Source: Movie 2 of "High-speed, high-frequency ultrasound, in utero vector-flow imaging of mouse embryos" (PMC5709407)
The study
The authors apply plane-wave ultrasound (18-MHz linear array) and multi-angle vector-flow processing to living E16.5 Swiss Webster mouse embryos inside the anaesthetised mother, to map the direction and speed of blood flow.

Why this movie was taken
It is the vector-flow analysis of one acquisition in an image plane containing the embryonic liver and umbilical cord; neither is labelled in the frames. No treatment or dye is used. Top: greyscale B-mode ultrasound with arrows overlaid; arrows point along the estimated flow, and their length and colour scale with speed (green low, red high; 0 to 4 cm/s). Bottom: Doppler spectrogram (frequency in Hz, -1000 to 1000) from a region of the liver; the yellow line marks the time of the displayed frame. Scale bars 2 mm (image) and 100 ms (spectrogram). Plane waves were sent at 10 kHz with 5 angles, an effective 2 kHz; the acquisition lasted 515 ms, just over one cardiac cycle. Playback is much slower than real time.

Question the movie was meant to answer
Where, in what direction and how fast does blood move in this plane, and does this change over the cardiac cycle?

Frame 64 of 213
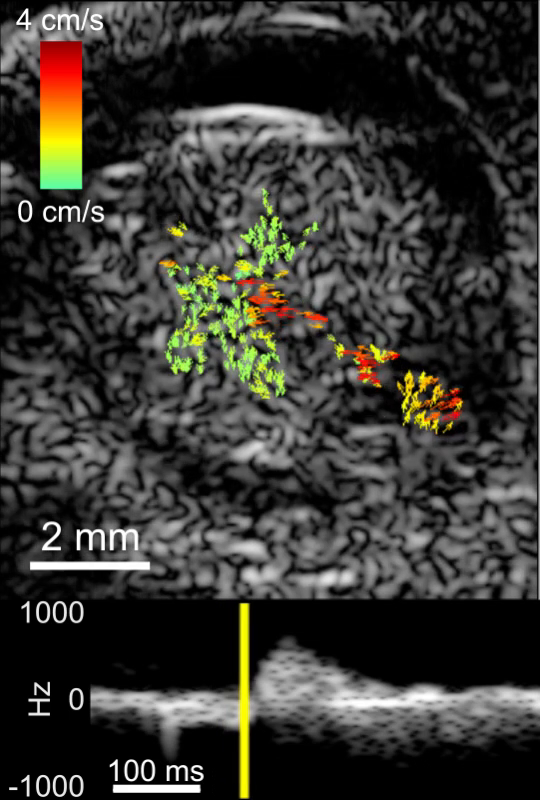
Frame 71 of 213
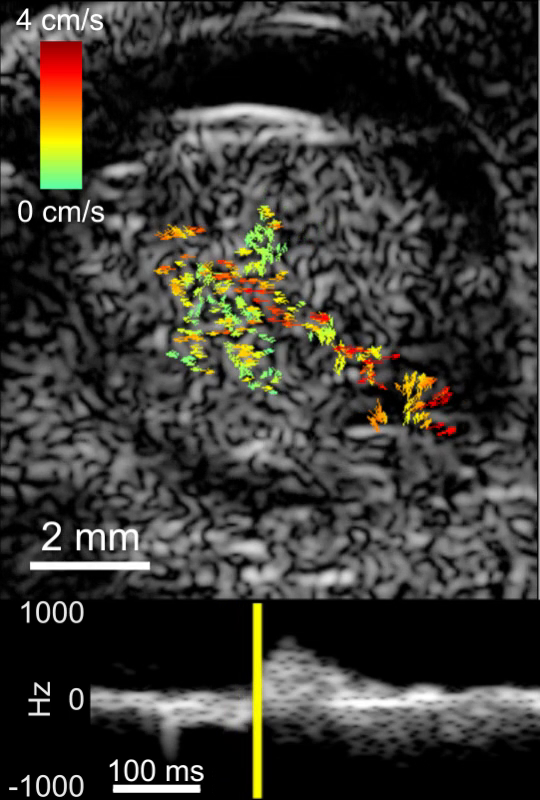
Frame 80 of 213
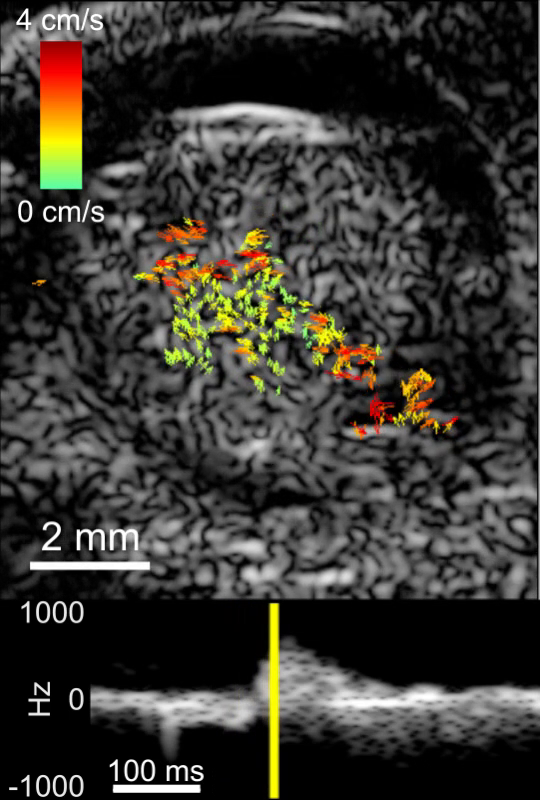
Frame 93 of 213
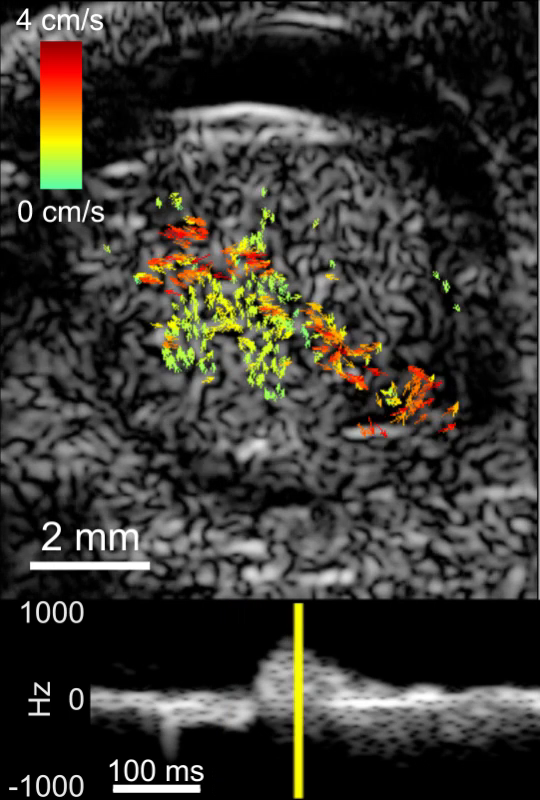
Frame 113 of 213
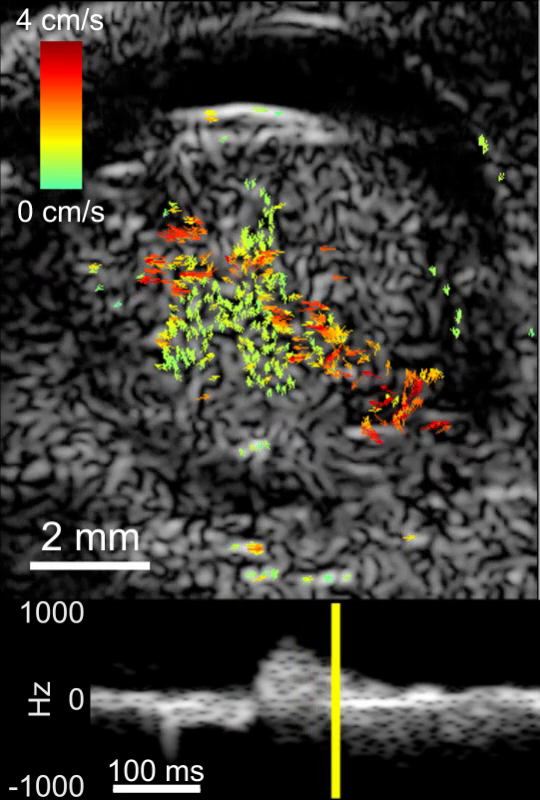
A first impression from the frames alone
A cord-side limb carries detectable flow only in the pulse and its aftermath: possible umbilical artery with no detectable late-diastolic flow. Seen: the limb is absent in sampled frames 1-61. It appears at frames 64-67, just before the liver trace turns positive, and is fast at 79-80. It is scattered near the peak, then coherent and near 4 cm/s at 134-146, pointing away from the probe. It slows to about 1-2 cm/s by 158-174, with faster spots at 182-188, and is gone by 200-213. The broader vessel next to it has flow in every frame. The notes treated the limb as a fluctuating patch, but over the whole movie it has one on-period of roughly 280 ms with mostly progressive slowing. Inference: this is what a pulsatile artery with diastolic run-off would do beside a continuously flowing vein. The scatter near the peak could come from speeds close to the Doppler limit, with coherence returning as blood slows. The limb would then give an in-plane artery and vein pair and a late-diastolic gap, which could reflect placental resistance or a slow heart.

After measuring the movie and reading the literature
Umbilical artery signal vanishes late between heartbeats
In one recording of a mouse fetus, the cord artery shows flow only during and after a single heartbeat and then drops below what the ultrasound can detect while the neighbouring vein keeps flowing; this is ordinary for the age, and the authors already label the vessels.

The tests that would decide whether flow stops cannot be run here: a lower wall filter, a second beat and 3D tracing all need raw data. What follows rests on one limb, one pulse and one on-period.

The first reader's observation is correct. In the main movie the limb is essentially empty in sampled frames 1-61, filled from about 65 to 197 (about 285 ms), and empty from 201, while the vessel beside it always has signal. Movie 1, the same acquisition in conventional colour flow, shows a blue tube flowing away from the probe in one run, Movie 1 frames 150-390; its neighbour is red throughout.

The artery-vein reading is right, but the authors already make it: their text calls the blue region the umbilical artery in systole and the red one the umbilical vein with continuous flow, and Fig. 4b labels both.

What remains is the late-diastolic gap. Loss of the plane is unlikely but not excluded. Onset and final disappearance occur with nearly still tissue; however, much of the fading, at frames 185-193, comes while speckle beside the limb is still changing. The embryo moves at about frames 133-155, when the vein shrinks. Late arrows lie across the vessel, so their speeds are not a trend. Orange wrap pixels support aliasing mid-pulse; median speed later declines, though unevenly.

The gap does not show that flow stopped. The filter described works out at about 0.86 cm/s axial here, and the limb's last colour is already about that speed or below.

One separate acquisition agrees in part. In Movie 3 the arterial side of the cord spectrogram is almost empty before its single pulse while the venous side is continuous, and a red limb appears beside the vein only with the pulse. It ends before any switch-off, and another red segment stays on throughout.

This is expected physiology. The nearest paper opened, a review, reports umbilical end-diastolic velocity detectable in 38% at E15.5 and 94% at E18.5. The heart was also slow: Fig. 3c implies 123-141 beats per minute, against 200-250 quoted. I infer, without a test, that these and the filter explain the gap. Another paper treats absent flow at gd14 as abnormal; one beat without a control cannot diagnose that here.

Verdict: real observation, correct reading, vessels identified in the source, gap of a known kind. Low interest.

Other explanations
1. OUT-OF-PLANE MOVEMENT as main cause of the switch-off: about 15%. For: at about frames 133-155 the embryo moves and the vein shrinks (Movie 1 red vein 1025 px at frame 1, 224 at frame 311); speckle beside the limb is still changing at frames 181-187 (0.63-0.73). Against: onset and final disappearance occur with shifts under about 1.2 px, and the same kind of pre-pulse silence is present at both ends of the movie.

2. WALL FILTER hiding slow forward flow: very likely contributes (about 80%); compatible with the best explanation, but removes any claim of zero or reversed flow. For: cutoff calculation and dark-blue final colour. Not testable without raw data.

3. CLUTTER OR REFLECTOR ARTEFACT: about 2%. For: limb tip abuts a bright reflector. Against: tube running toward the liver, opposite sign to vein, one pulse-locked episode.

4. SPLIT OR ALIASED VEIN: about 2%. Against: blue from the first low-speed frames, before wrapping, and separate from the red vessel.

5. PATHOLOGICAL placental resistance: under 5%. No control, no second beat; failure to detect end-diastolic flow is frequent near this age and the heart is slow. For: one paper calls the sign abnormal.

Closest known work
NEAREST: PMC4227466 (opened, passages), a review of mouse vitelline and placental blood flow. It cites Mu and Adamson 2006: umbilical-artery end-diastolic velocity very low before E14.5, detected in 38% at E15.5 and 94% at E18.5. Same: end-diastolic flow often undetected around this age. Differs: conventional gated Doppler, other stages; E16.5 lies between. Against: by E18.5 detection is nearly universal, and the same review says positive end-diastolic velocity is first detected at E15.5, so E16.5 absence is plausible, not required. Left as new: only an in-plane view of one artery and vein over one beat.

PMC5767031 (opened, passages): absent or reversed umbilical end-diastolic flow in some fetuses of NK/mast-cell-deficient mothers at gd14, while wild type always had it. Partly conflicts with the review.

PMC10764924 (opened, passages): measures umbilical-artery pulsatility index in pregnant mice; no late-diastolic gap in the passage read.

PMC5709407 (source, opened): labels artery and vein. Mu and Adamson 2006 itself not opened.

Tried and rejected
Plane loss as the main cause of switch-off: judged unlikely, not excluded; onset and final disappearance occur with still tissue, but much of the fading at frames 185-193 comes before it. Clutter artefact: rejected by the Movie 1 colour tube. Speed curve from arrow colours: dropped because late arrows cross the limb. Exact axial speed from Movie 1: approximate only because colour is blended over speckle, and the p90 does not fall smoothly. Silence of every cord artery: not claimed; in Movie 3 red pixels in the whole cord box stay at 184-333 before the pulse (rising to about 1100), from a segment beyond the vein and small patches. Beat period: Fig. 3c scale bar and stated duration disagree, so a range is given.

